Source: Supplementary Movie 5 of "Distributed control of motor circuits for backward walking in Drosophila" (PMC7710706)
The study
The authors ask how the Moonwalker Descending Neurons (MDNs), cholinergic neurons from the brain whose activation makes flies walk backwards, act on leg motor circuits in the ventral nerve cord (VNC). They stimulate MDNs with light and record calcium in candidate target neurons.

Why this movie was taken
It is part of a functional imaging screen of driver lines, many labelling several cell types. The CNS of an adult female was dissected and imaged ex vivo by two-photon microscopy. MDNs express the red-light-activated channel CsChrimson (split MDN-LexA); cells in the VT029570-GAL4 line, used to examine a type called LBL40, express the calcium sensor GCaMP6s. Left: maximum projection of raw GCaMP6s images (grey), averaged over 10 sessions. Right: corresponding ΔF/F0, colour scale 0 (dark blue) to 5 (red). A red square marks red light; the related figure uses a 20-s stimulus starting 10 s into imaging. About one VNC volume per second (27 slices, 6 µm apart), 60 frames. No clock, scale bar or orientation label.

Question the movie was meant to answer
Does calcium in the labelled VNC cells change when MDNs are stimulated, and if so where, when and in which direction?

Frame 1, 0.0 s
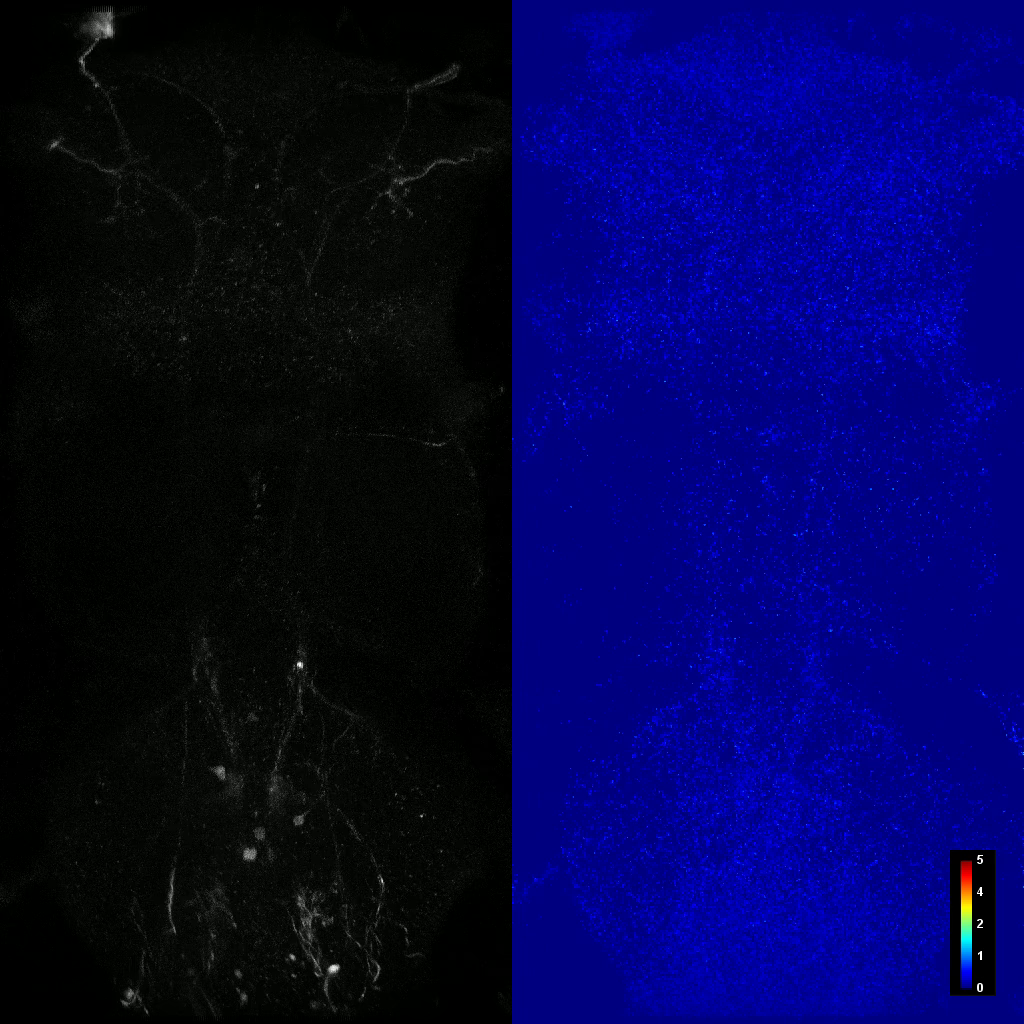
The system is the fly's ventral nerve cord, which holds the local circuits that turn commands from the brain into leg movements. The moonwalker neurons descend from the brain into these leg circuits. They are cholinergic, and acetylcholine is usually excitatory in the fly CNS, acting through nicotinic receptors. Red light will open CsChrimson and depolarise these neurons, and any labelled cell they drive, directly or through intermediates, should admit calcium and brighten its GCaMP6s. Because the CNS is dissected out, moving legs cannot supply sensory feedback, so a response would have to arise within the isolated tissue.

VT029570-GAL4 labels more than one cell type here: paired branching neurites in the front-leg neuromeres, and, within and behind the hind-leg neuromere, scattered cell bodies, some near the midline, with long processes. The middle-leg neuromeres between them are almost unlabelled. LBL40 cannot be singled out from this frame alone.

No red square is present, so the labelled cells are at their pre-stimulus baseline. ΔF/F0 sits near zero throughout, with only fine speckle that is probably detection noise. The bright somata and neurites in the raw image reflect sensor level and resting calcium, not evoked activity. Since the ΔF/F0 scale starts at zero, inhibition could appear only as dimming in the raw image.

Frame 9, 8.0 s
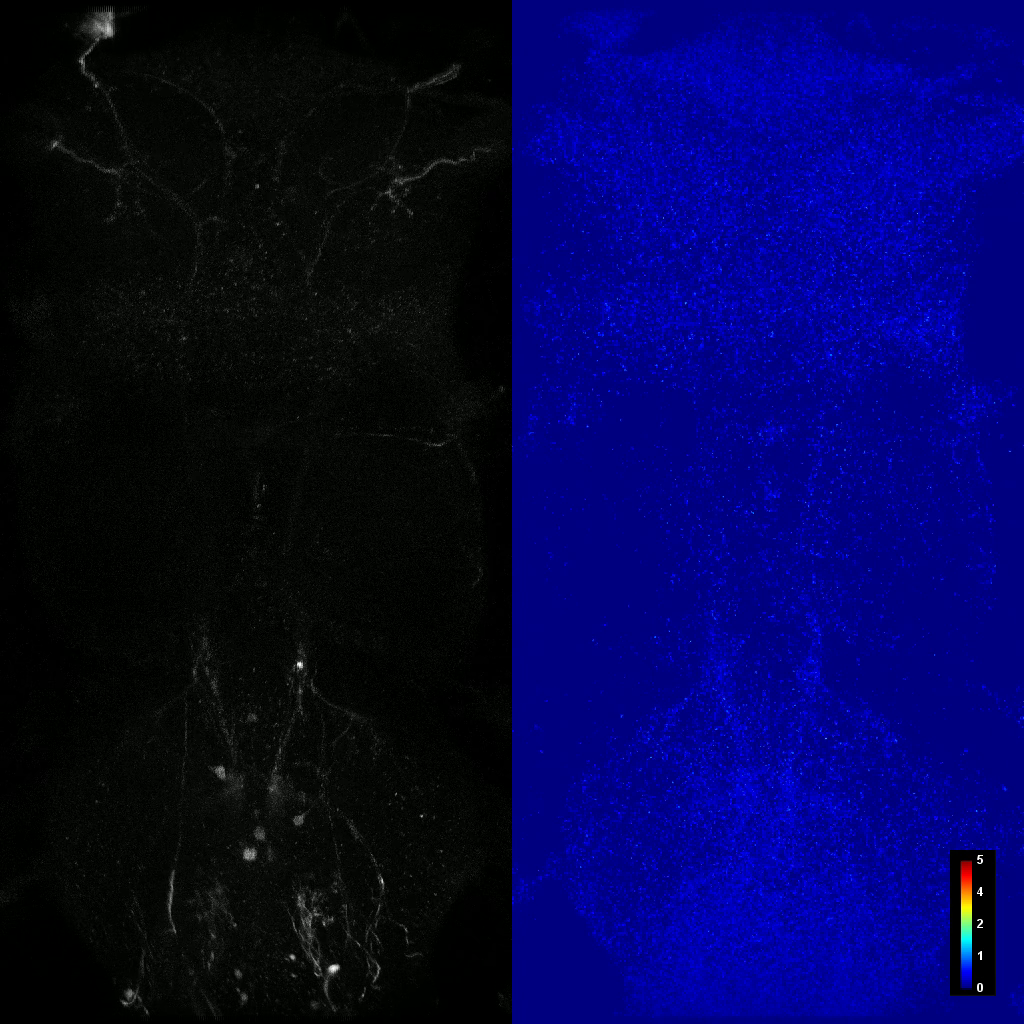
The labelled cells are still at rest. No red square has appeared, so the moonwalker neurons are not yet being driven, and over these 8 s no soma or neurite brightens beyond the flicker between neighbouring volumes. ΔF/F0 stays far below 1 everywhere, and the raw GCaMP6s pattern is unchanged. The fine speckle is slightly denser along the paired tracts entering the hind-leg neuromere, which probably reflects larger fluctuations where there is more fluorescence, not evoked activity.

This steadiness matters for what follows: the CNS shows no drift or progressive calcium rise under the imaging laser, so a later change locked to red light could be attributed to the stimulus with more confidence. It does not show that the neurons are silent. Spontaneous calcium events at different times in different sessions would be diluted by averaging ten of them, and tonic firing would be absorbed into F0.

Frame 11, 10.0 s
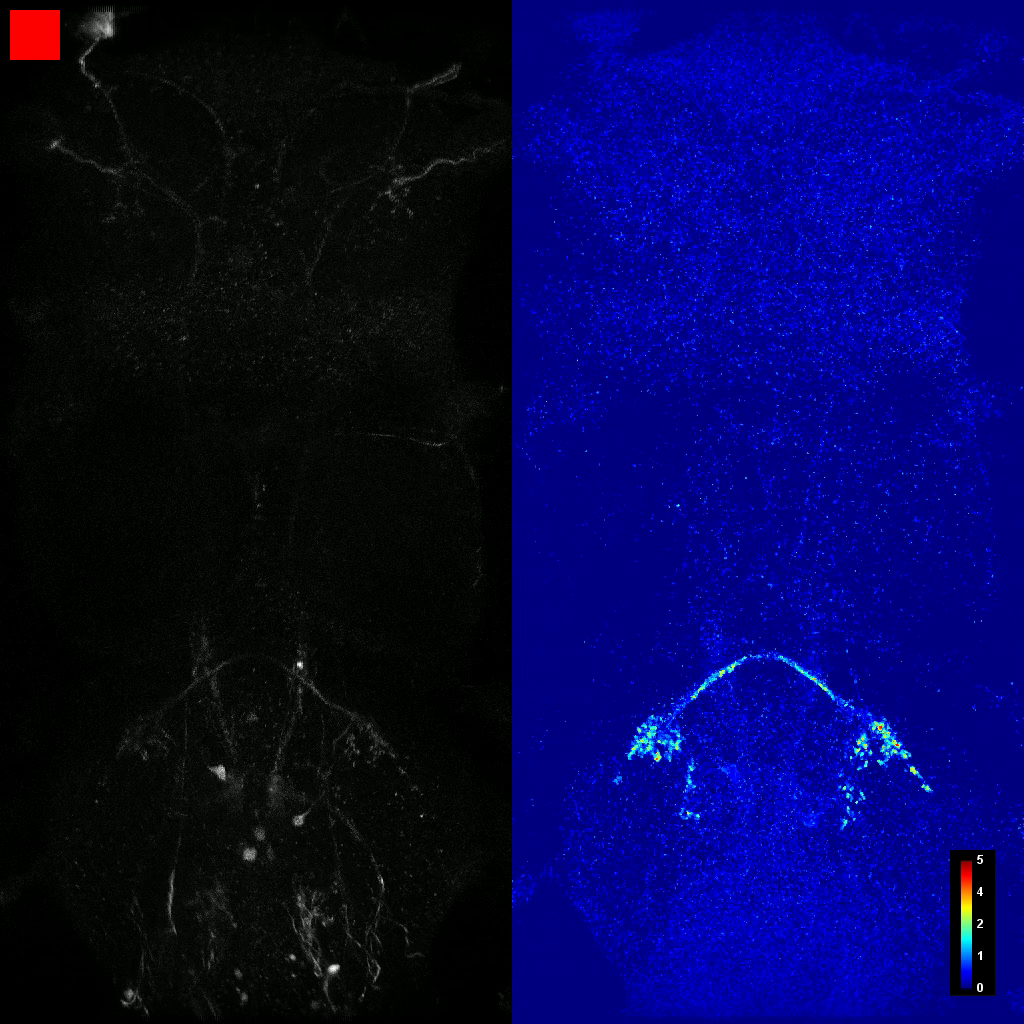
Red light is now driving the moonwalker neurons, and one bilateral set of VT029570-GAL4 neurons is strongly excited. With the red square, a fine commissure crossing the midline of the hind-leg neuromere brightens, as do arbors on both sides. Within one volume ΔF/F0 goes from baseline at 9 s to about 1 in the outer twigs and commissure flanks, with spots near 3, while the midline crossing and thick branch points are nearer 0.5. The commissure also emerges in raw GCaMP6s, so this is real calcium entry rather than only a small F0 inflating the ratio.

Two paired somata near the midline already rise in the same volume, to about 0.5 in ΔF/F0 from a resting reading near 0.2, and brighten by about half in the raw image. Their start is therefore not measurably delayed; the rise is only smaller than in the twigs. In insects, spikes and synaptic inputs lie on the neurites, which fits the strongest early signal lying there.

The front-leg neurites and the other somata stay at baseline, and the whole tissue does not lighten, which argues against red light leaking into the detector. The bilateral pair is a good candidate for LBL40. In the male nerve cord connectome, LBL40 is a bilateral cholinergic neuron, among the top targets of MDN, and flexes the hind leg (PMC13384506). One-second sampling cannot separate direct from relayed input here.

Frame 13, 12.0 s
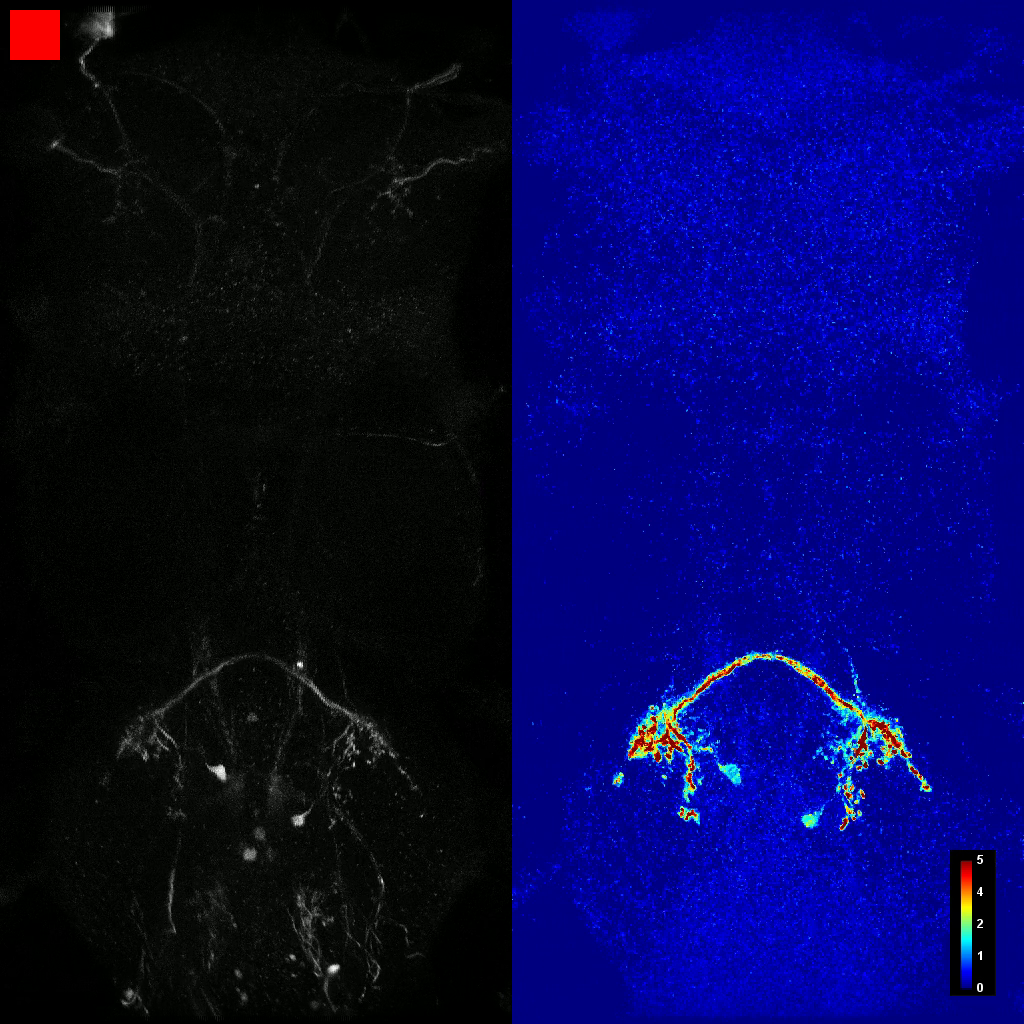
The same bilateral neurons keep loading calcium as the moonwalker drive continues. ΔF/F0 in the commissure and main branches climbs from about 1 or less to 2–3 by 11 s and to roughly 3–3.5 now, with a minority of pixels at the top of the scale. The gain over the second volume is much smaller than over the first in the outer twigs and commissure, while the thick branch points are still climbing. This ramp probably combines sustained firing with the slow rise of GCaMP6s; it need not mean that input is still strengthening.

One soma on each side now responds clearly, passing 1 at 11 s and reaching about 1.6 at 12 s, and brightens in the raw signal too. A short process points from each toward the active arbor, strengthening the case that they belong to these neurites. Their slower climb fits somata remote from the spike and synaptic sites, although their high resting fluorescence also lowers the ratio.

Finer medial twigs join in, plus a thin process running toward the front of the cord, clear on one side only. A separate small soma on the midline, inside the arch of the commissure, also begins to brighten, by about 30% in the raw image, too little to stand out in ΔF/F0. The other labelled somata and the front-leg neurites stay at baseline, so the excitation is selective.

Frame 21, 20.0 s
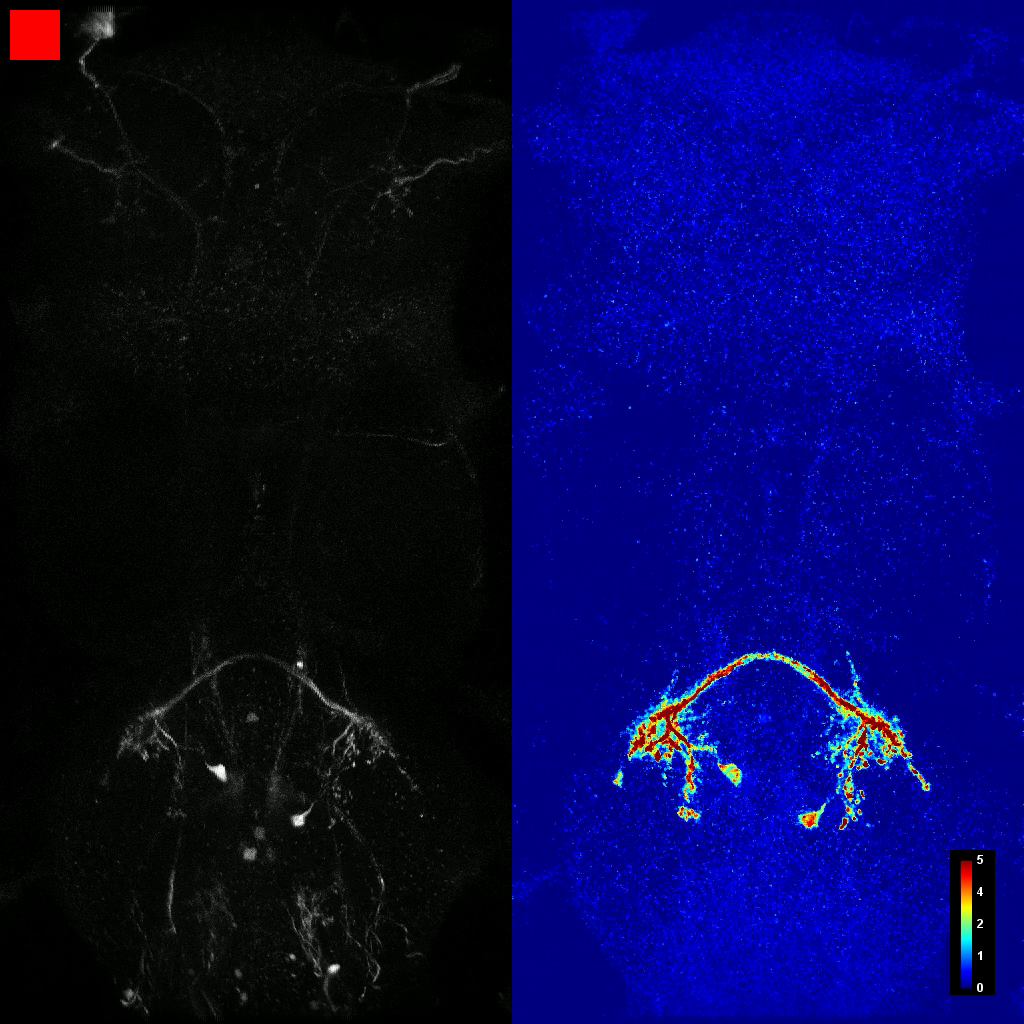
The moonwalker drive keeps the bilateral neurons excited, and the response has spread rather than faded. Ten seconds into the light, the thick branches have filled in to the top of the ΔF/F0 scale; in the raw image, which is not clipped there, they have climbed from about 3 times above rest at 12 s to about 5. The commissure and outer twigs instead levelled off near 12–13 s and have held close to that, the commissure about 3.6 on its flanks and 2.6 at the midline. There is no clear sign of adaptation. Sustained input probably keeps these cells firing, with calcium entry balancing extrusion in the fine neurites while thick ones still accumulate.

The two somata follow this slower course, climbing gradually from about 1.6 to roughly 2.6 and 3, one ahead of the other. Calcium probably accumulates slowly there because a soma has little membrane for its volume; entry through its own channels and diffusion from the neurite are both possible. The process joining each soma to the arbor is now clearer, supporting common identity.

A thin process toward the front of the cord now also appears on the second side, so the earlier one-sidedness was probably a matter of detection. The small midline soma has kept rising, to about 70% above rest in the raw image, so prolonged drive does recruit it weakly. Other labelled cells stay at baseline.

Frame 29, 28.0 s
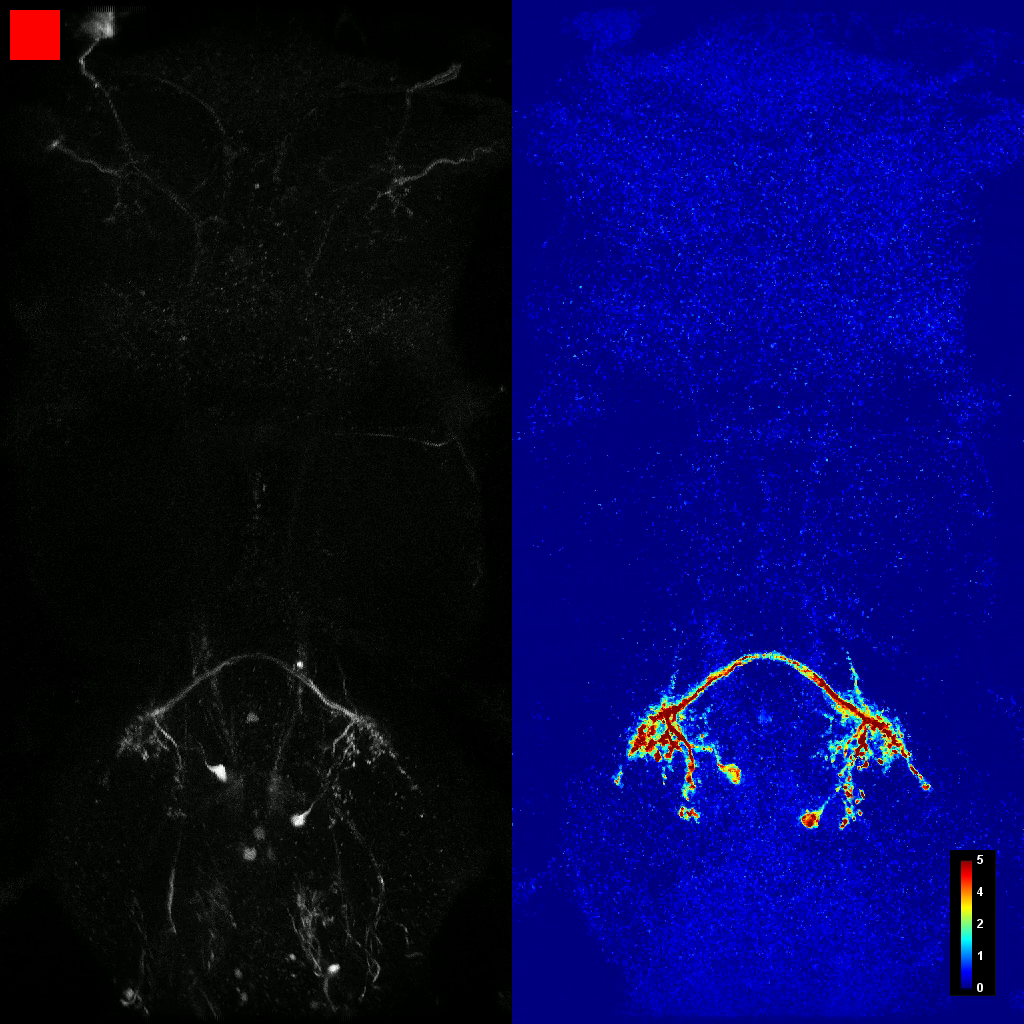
The moonwalker drive still holds the bilateral neurons in a high-calcium state 18 s into the light, and their compartments now differ slightly in trend. The two somata load slowly, from about 2.6 and 3.0 to 2.9 and 3.5, with the one that led at 20 s still ahead. The thick branches are steady, clipped in ΔF/F0 but level in the raw image since about 24 s. The midline part of the commissure and the outer twigs on one side sit about a tenth below their level at 12–15 s; the commissure flank on that side has not fallen.

Because compartments of the same cells differ, general bleaching or a laser-driven calcium rise is an unlikely cause. The easing is small and patchy. Firing may have relaxed a little, through spike adaptation, synaptic depression or CsChrimson desensitisation, with thin processes showing it first while the bulky somata still integrate; uneven local calcium handling could do the same.

The small midline soma now responds unmistakably, though weakly: it is nearly twice its resting brightness in the raw image, has risen gradually since 11 s, and the somata behind it have not changed. ΔF/F0 there stays below 1. It probably belongs to a second, weakly recruited cell, since no process is seen joining it to the arch. The front-leg neurites remain at baseline.

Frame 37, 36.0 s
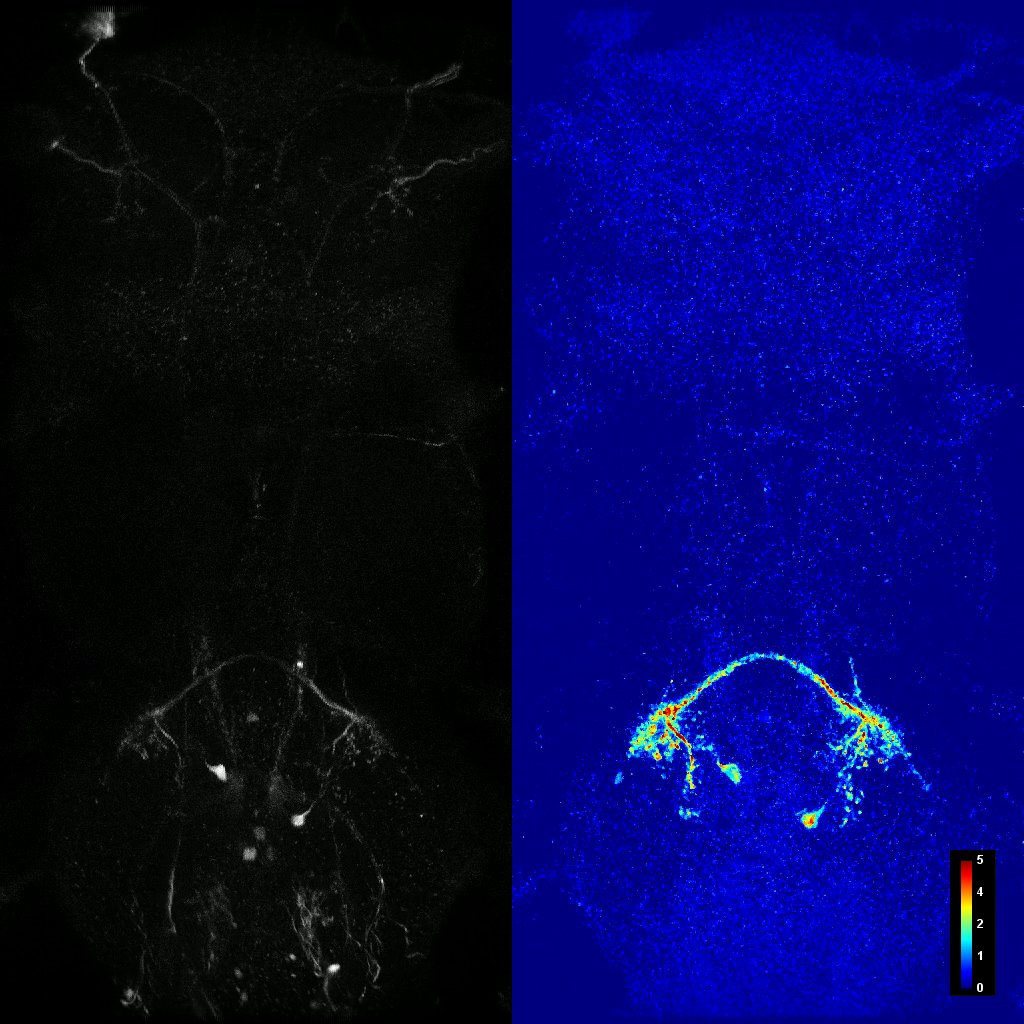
The excited neurons are recovering now that the moonwalker drive has stopped. The red square is still present at 29 s and gone at 30 s; ΔF/F0 is almost unchanged at 30 s and falls steadily from 31 s, so the high-calcium state depended on the light. Thin compartments empty fastest at first: by now the midline commissure has fallen to about 1.4, roughly half its level in the light, and the outer twigs to about 1–2, a third on one side. The thick branches keep about 3, nearly two thirds, with a few spots near 5. The somata also keep about two thirds, at roughly 1.9 and 2.3 overall. Fine neurites have much membrane per volume, so pumps probably clear them fastest.

Six seconds after light-off, much signal remains. Chrimson channels close in about 25 ms in other work (PMC5931537), so they are not what lingers. Slow calcium clearance probably contributes, but GCaMP6s unbinding alone is an unlikely cause, because arbors in the LUL130 line in the same study, with the same sensor and stimulus, lose half their signal in 3–4.5 s, against 7–10 s in most compartments here. Brief persistent firing is possible.

The small midline soma is fading slowly too: it is still about two thirds above rest in the raw image, so its response follows the light as well.

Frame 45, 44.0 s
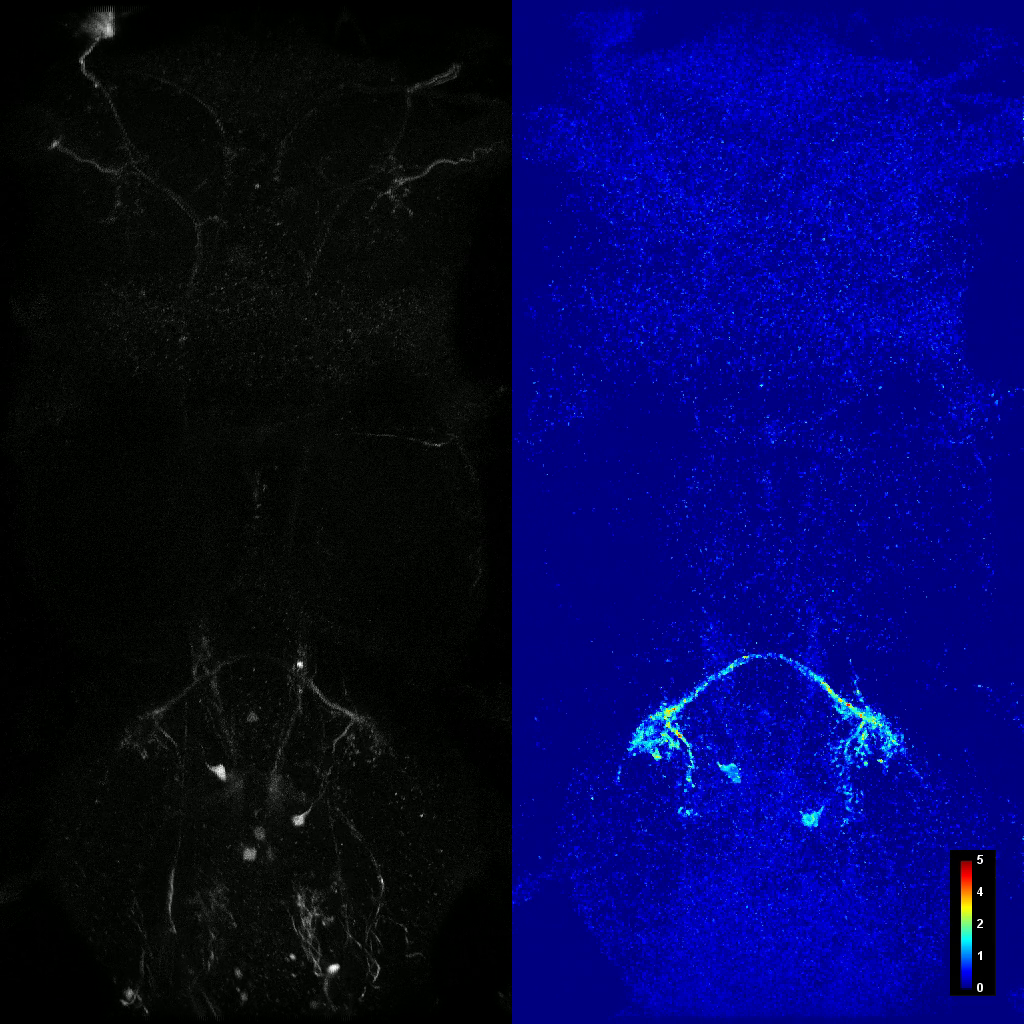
The bilateral neurons keep clearing their calcium about 14 s after the light went off. The decline is smooth, with no rebound or plateau, so they follow the moonwalker drive rather than latching into a self-sustained active state. The midline commissure is down to about 0.6, a quarter of its level in the light, and nearly invisible again in raw GCaMP6s; its flanks and the larger twig field are near 1.

The somata and thick branches now run in parallel. The somata have fallen to about 1.2 and 1.4, so the leading one ends close to its partner, and the thick branches to about 1.8, with spots of 2–3. Each keeps a little over a third of its level in the light. The thick branches therefore show the most signal because they started highest, not because they clear most slowly. A large calcium load leaving through pumps and exchangers would give this tail, perhaps prolonged by release from mitochondria or ER; weak residual firing remains possible.

The small midline soma is still about 40% above rest in the raw image. Other labelled cells show no response at light-off, giving no sign of rebound excitation after inhibition. One front-leg neurite has brightened by about 20% over the last 10 s, but gradually and in step with a small drift of the tissue, so it is probably not evoked.

